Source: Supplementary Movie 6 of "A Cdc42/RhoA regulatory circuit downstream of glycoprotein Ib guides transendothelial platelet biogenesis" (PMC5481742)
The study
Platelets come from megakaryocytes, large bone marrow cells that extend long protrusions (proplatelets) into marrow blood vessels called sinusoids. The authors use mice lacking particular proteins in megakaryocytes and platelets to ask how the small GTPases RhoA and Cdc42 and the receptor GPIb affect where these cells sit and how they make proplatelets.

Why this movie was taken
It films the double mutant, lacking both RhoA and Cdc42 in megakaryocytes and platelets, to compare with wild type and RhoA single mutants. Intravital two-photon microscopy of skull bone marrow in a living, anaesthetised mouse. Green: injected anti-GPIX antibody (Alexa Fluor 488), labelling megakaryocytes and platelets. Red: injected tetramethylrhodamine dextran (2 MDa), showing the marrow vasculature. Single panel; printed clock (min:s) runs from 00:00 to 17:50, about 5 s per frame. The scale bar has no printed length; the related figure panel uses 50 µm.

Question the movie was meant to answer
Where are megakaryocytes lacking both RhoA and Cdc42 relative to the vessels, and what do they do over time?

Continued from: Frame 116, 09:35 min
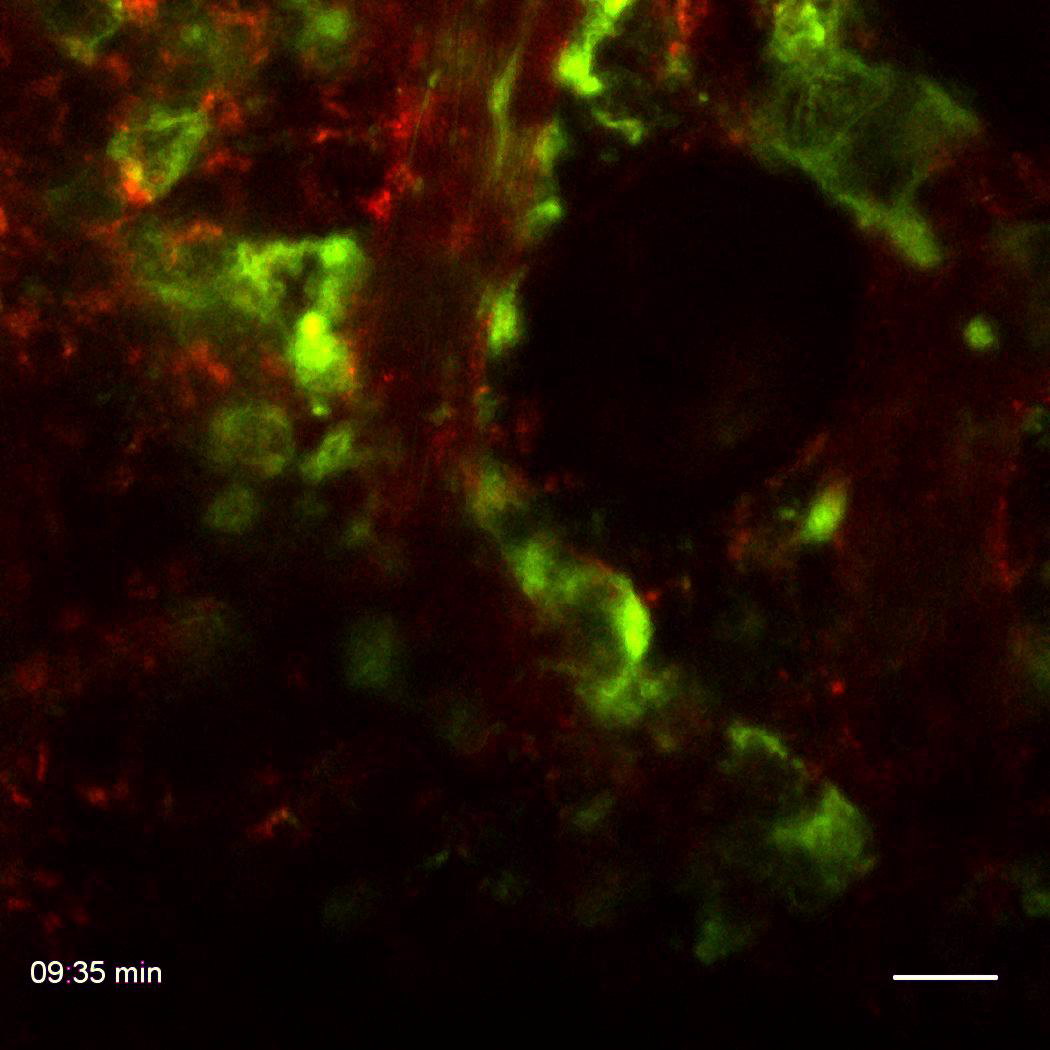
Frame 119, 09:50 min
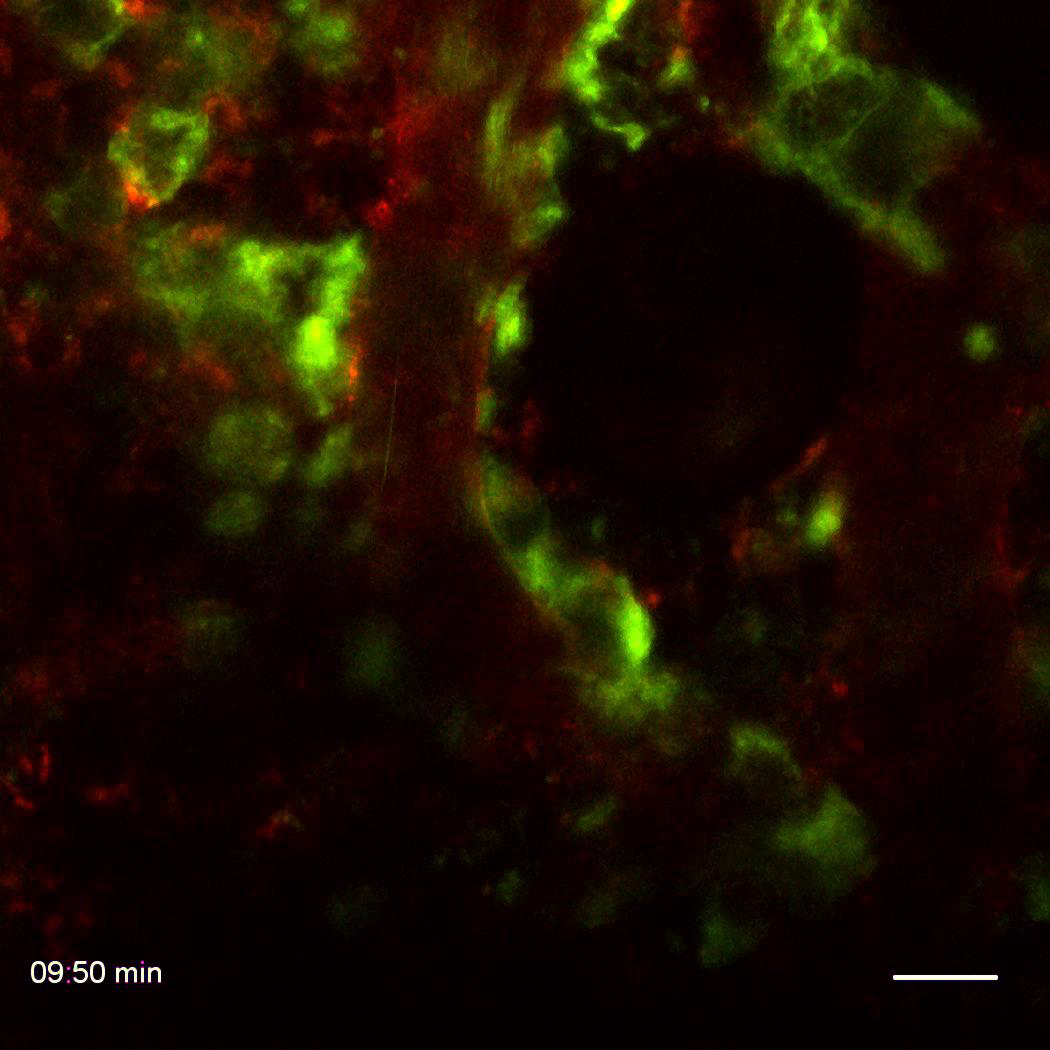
The double-mutant megakaryocytes keep their places over these 15 seconds, and their position outside the lumen is now easier to judge. A thin dextran-bright line, probably the endothelial lining with trapped or internalised dextran, has sharpened along the lumen-facing side of the elongated cell, and a similar edge brightens between the cluster and the blood. Both cells therefore appear to lie against the wall on the marrow side. The elongated cell's GPIX-poor interior also reappears at its upper end; since several cells change cross-section together, a small focus shift is more likely than remodelling.

The GPIX-positive strand in the central sinusoid persists while passing-cell streaks change, further supporting anchorage. By 09:50 its lower part is broader and hazier, approaching GPIX-positive material on the adjacent wall. That material could include its parent cell, but no continuous link is resolved.

The small body by the other vessel shifts hardly more than the nearby tissue, so it has not clearly travelled.

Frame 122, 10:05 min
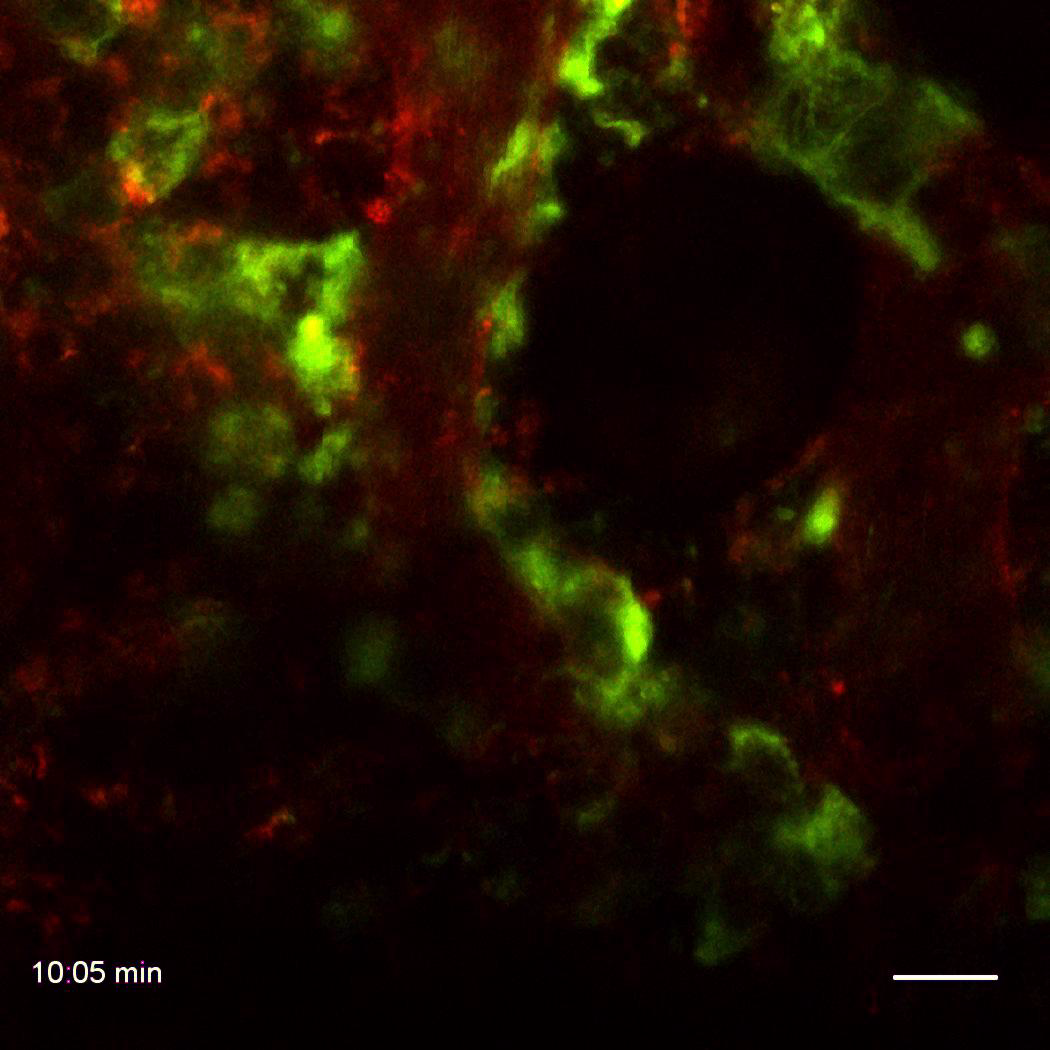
The double-mutant megakaryocytes stay beside the sinusoids, and the brief changes across the field come from tissue moving in depth rather than from remodelling. At 10:00 the cluster, elongated cell and neighbouring cells all change cross-section together, then largely recover by 10:05. The thin dextran line along the elongated cell is lost as the plane shifts, so it still fits a thin endothelial lining but is visible only at some depths.

The shift also reveals more of the GPIX-positive strand in the central sinusoid. At 10:00 it is a sharp spindle with thin tails both upstream and downstream, more than 100 µm from end to end (if the bar is 50 µm); at 10:05 it is a slanted body close to GPIX-positive wall material. A thick segment on a long thin thread fits an anchored proplatelet, but its parent cell is not shown.

The large cell by the other vessel is crossed by a fine GPIX-positive line that has been there since early in the movie. It separates a mottled part from a smoother one, so it may be the border between two touching megakaryocytes. Finer stripes in the mottled part could be demarcation membranes or surface folds. The small body beyond the tip has not clearly moved.

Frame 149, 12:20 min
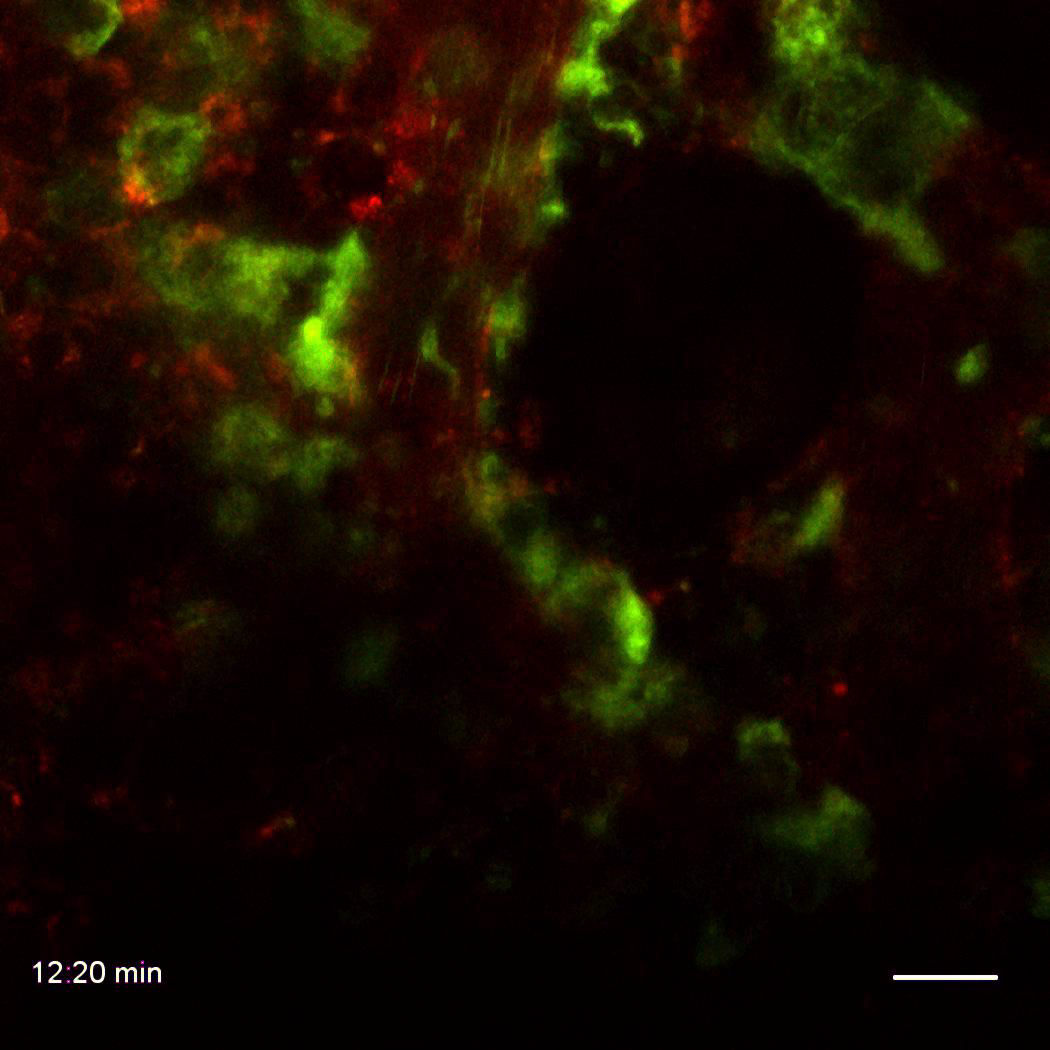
The double mutant draws out a proplatelet-like strand in the central sinusoid. From 10:30 the GPIX-positive body beside the wall thins and advances, and by 11:10 its bright part is roughly 90 µm long (if the bar is 50 µm), with a fainter thread continuing upstream. Flow drag on a strand held at one end probably draws it out, perhaps with microtubule sliding. By 11:35 a thicker segment with a fine tail lies farther along, and by 12:20 this segment has shortened and bent sharply. A faint thread still runs from it back toward the wall and upstream, so it has probably not detached yet; slackening of the thread or of local flow could let it buckle. Its advance, about 1 µm per second or less, is far below that of passing cells and also fits a tether. Its parent cell remains unproven.

The cluster, elongated cell and large cell stay beside the vessels, with none entering whole. The small body by the neighbouring vessel creeps another 10 µm or so and becomes oval.

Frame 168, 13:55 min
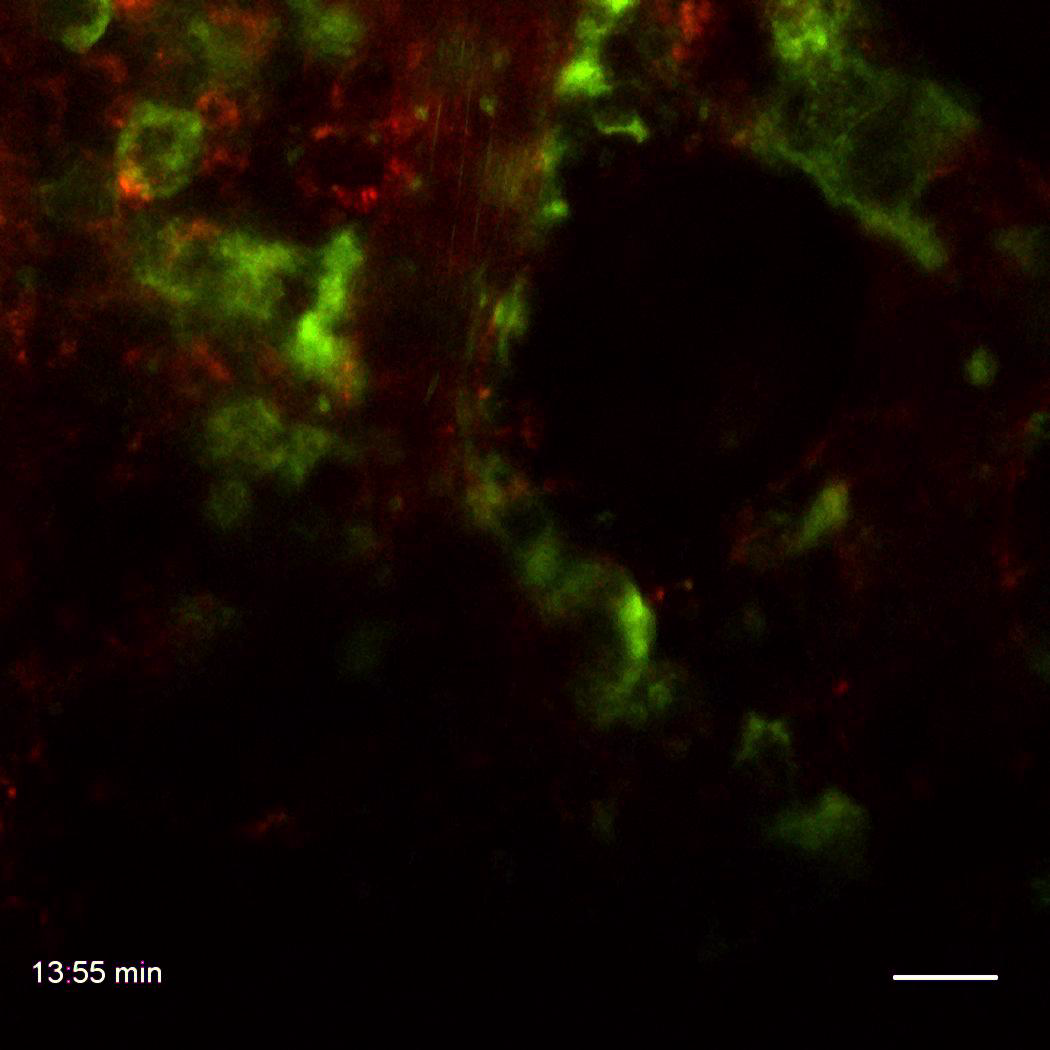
The thick end of the proplatelet-like strand disappears from mid-lumen, a possible release. By 12:35 it has straightened into a spindle aligned with the vessel, with a faint thread still trailing upstream, and it is there at 12:45. At 12:50 it is gone. In the same five seconds a fainter strand with a small rounded end appears about 12 µm nearer the wall (if the bar is 50 µm), hanging from GPIX-positive wall material. Flow may have broken off and carried away the bright end while the rest swung back to the wall, or the whole piece may have swung sideways and partly out of plane. Its fate, including any division into platelets, is not shown.

The wall strand and its rounded end then stay in much the same place through 13:55 while streaks change. They are therefore probably attached, as a proplatelet remnant, a new short protrusion or adherent platelets, rather than passing platelets.

The double-mutant cluster, elongated cell and large cell keep their vessel contacts, and none enters whole. The small body by the neighbouring vessel advances only a few micrometres, so it probably still adheres there.

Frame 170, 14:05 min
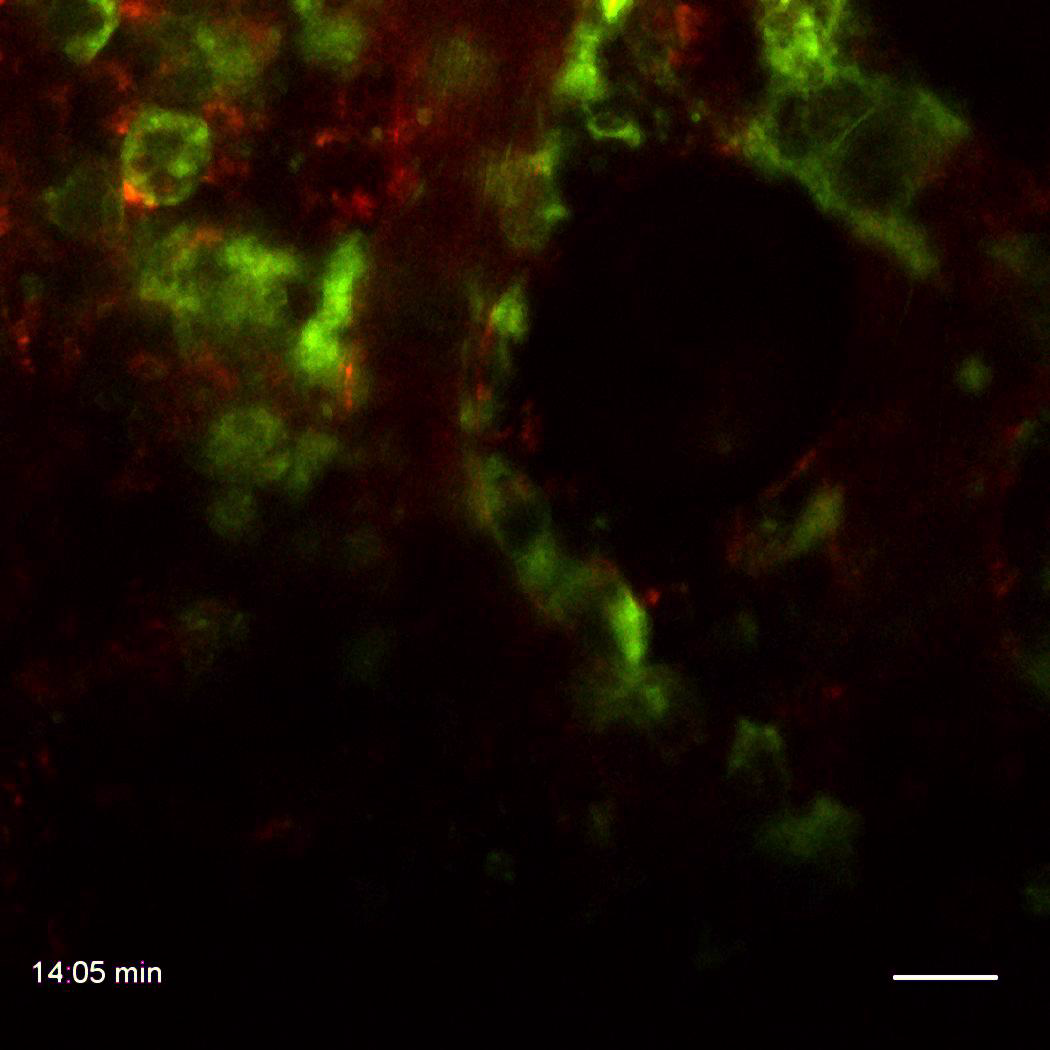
The double-mutant megakaryocytes hold their positions for these ten seconds. A shift in focus and field, with a sudden brightening, probably explains the clearer interiors of several separate cells. The line crossing the large cell by the other vessel sharpens too; it still divides two parts that could be touching cells.

The new plane shows the sinusoid wall better. A thin dextran line sharpens along the vessel-facing edge of the cluster, again placing those cells on the marrow side if the line marks endothelium. A similar line appears on the opposite wall, above the elongated cell, with the brighter GPIX-positive body on its marrow side and a faint strand and small rounded body on its lumen side. Strand and rounded body stay in place through 14:05 despite the change of plane, which supports attachment. They could be a short proplatelet through the wall or adherent platelets; no link across the line is resolved.

Passing-cell streaks fade by 14:05, which may also reflect the focus shift rather than slower flow. The small body by the neighbouring vessel has not clearly travelled.

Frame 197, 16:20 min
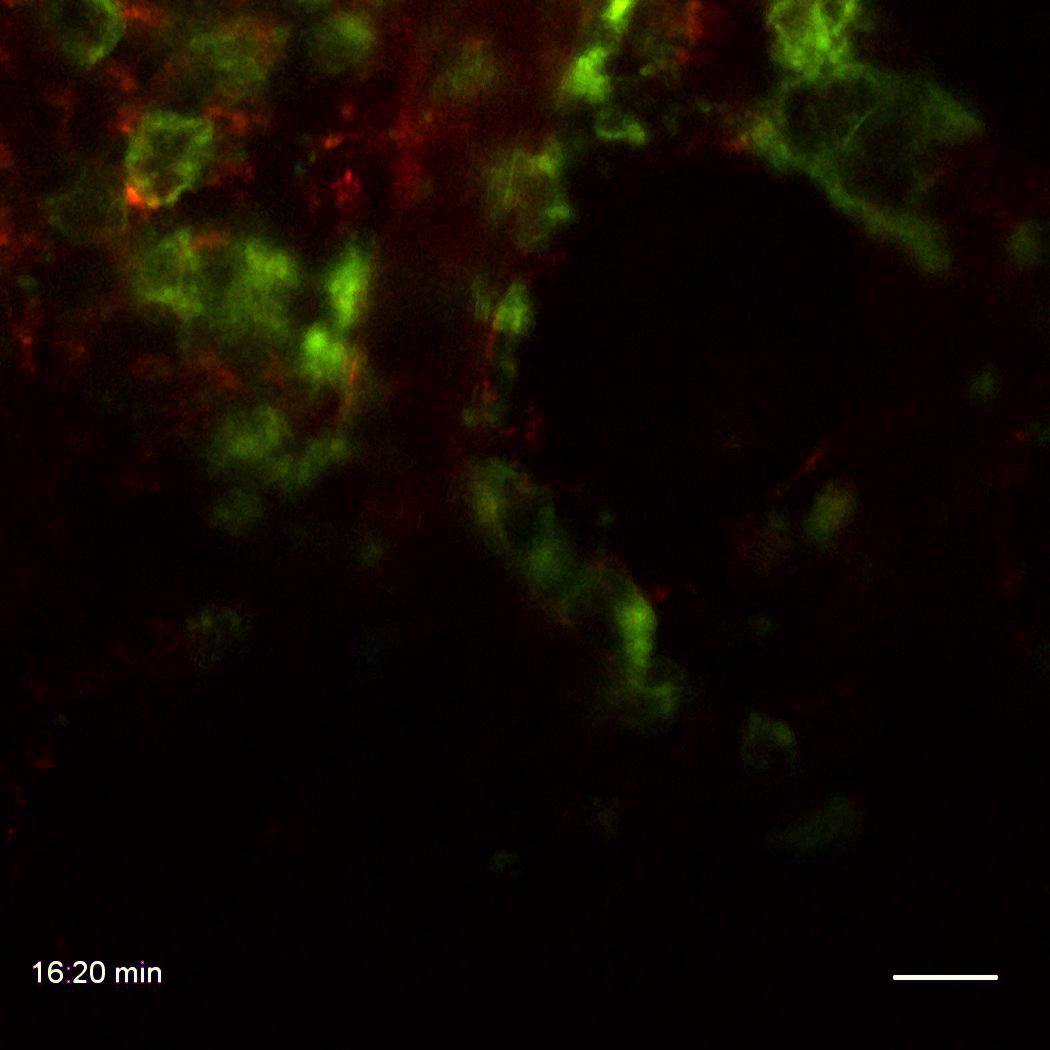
The brightest part of the double-mutant cluster, bordering the sinusoid, slowly narrows at its middle. Its GPIX-positive profile is continuous at 14:05, has a clearer waist by 15:10 and is nearly two lobes by 16:20: a longer upper one and a rounded lower one. The gradual, one-way change could be membrane remodelling toward a large fragment. However, each lobe is tens of micrometres long (if the bar is 50 µm), so this could also be two touching cells revealed by focus drift. A cleft opens in the cluster at the same time and several other cells dim, favouring some drift. The lobes remain at the sinusoid edge and neither is released.

On the opposite wall, faint GPIX-positive strands show best at 14:50 and then fade, while a dimmer spot remains. GPIX signal falls by more than a quarter across the whole field meanwhile, so fading alone does not show that the strands were lost; a short protrusion or adherent platelets both still fit.

The large cell's tip and the small body beyond it move only with the tissue, and no whole megakaryocyte enters a vessel.

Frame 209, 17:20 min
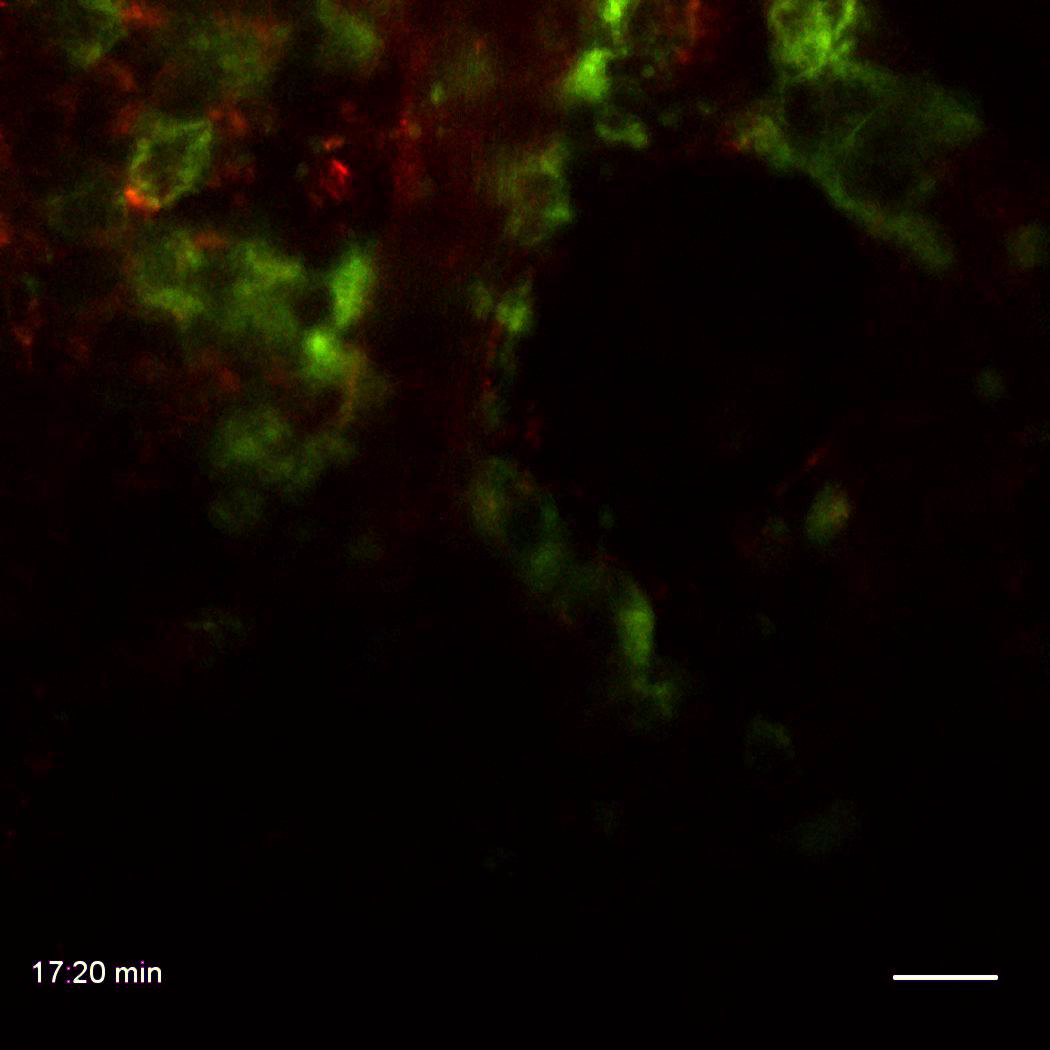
The two bright lobes at the sinusoid edge of the double-mutant cluster stay joined by a narrow waist for this minute, and neither is released. The gap between the upper lobe and the rest of the cluster becomes a darker, rounded cleft, so this lobe looks more like a separate cell or a deeply indented part of one. Other cells also change cross-section, including the ringed cell farther into the marrow, so focus drift still explains this at least as well as active constriction. A faint GPIX-positive haze now extends slightly past the dextran line below the lobes. It could be a small bulge toward the lumen or out-of-focus signal, but it is not a proplatelet.

The line across the large cell by the other vessel is still there, as expected of a stable border between touching cells or a persistent fold, while the tip does not extend. The small body beyond it has hardly travelled, so it probably still adheres. No whole megakaryocyte enters a vessel.

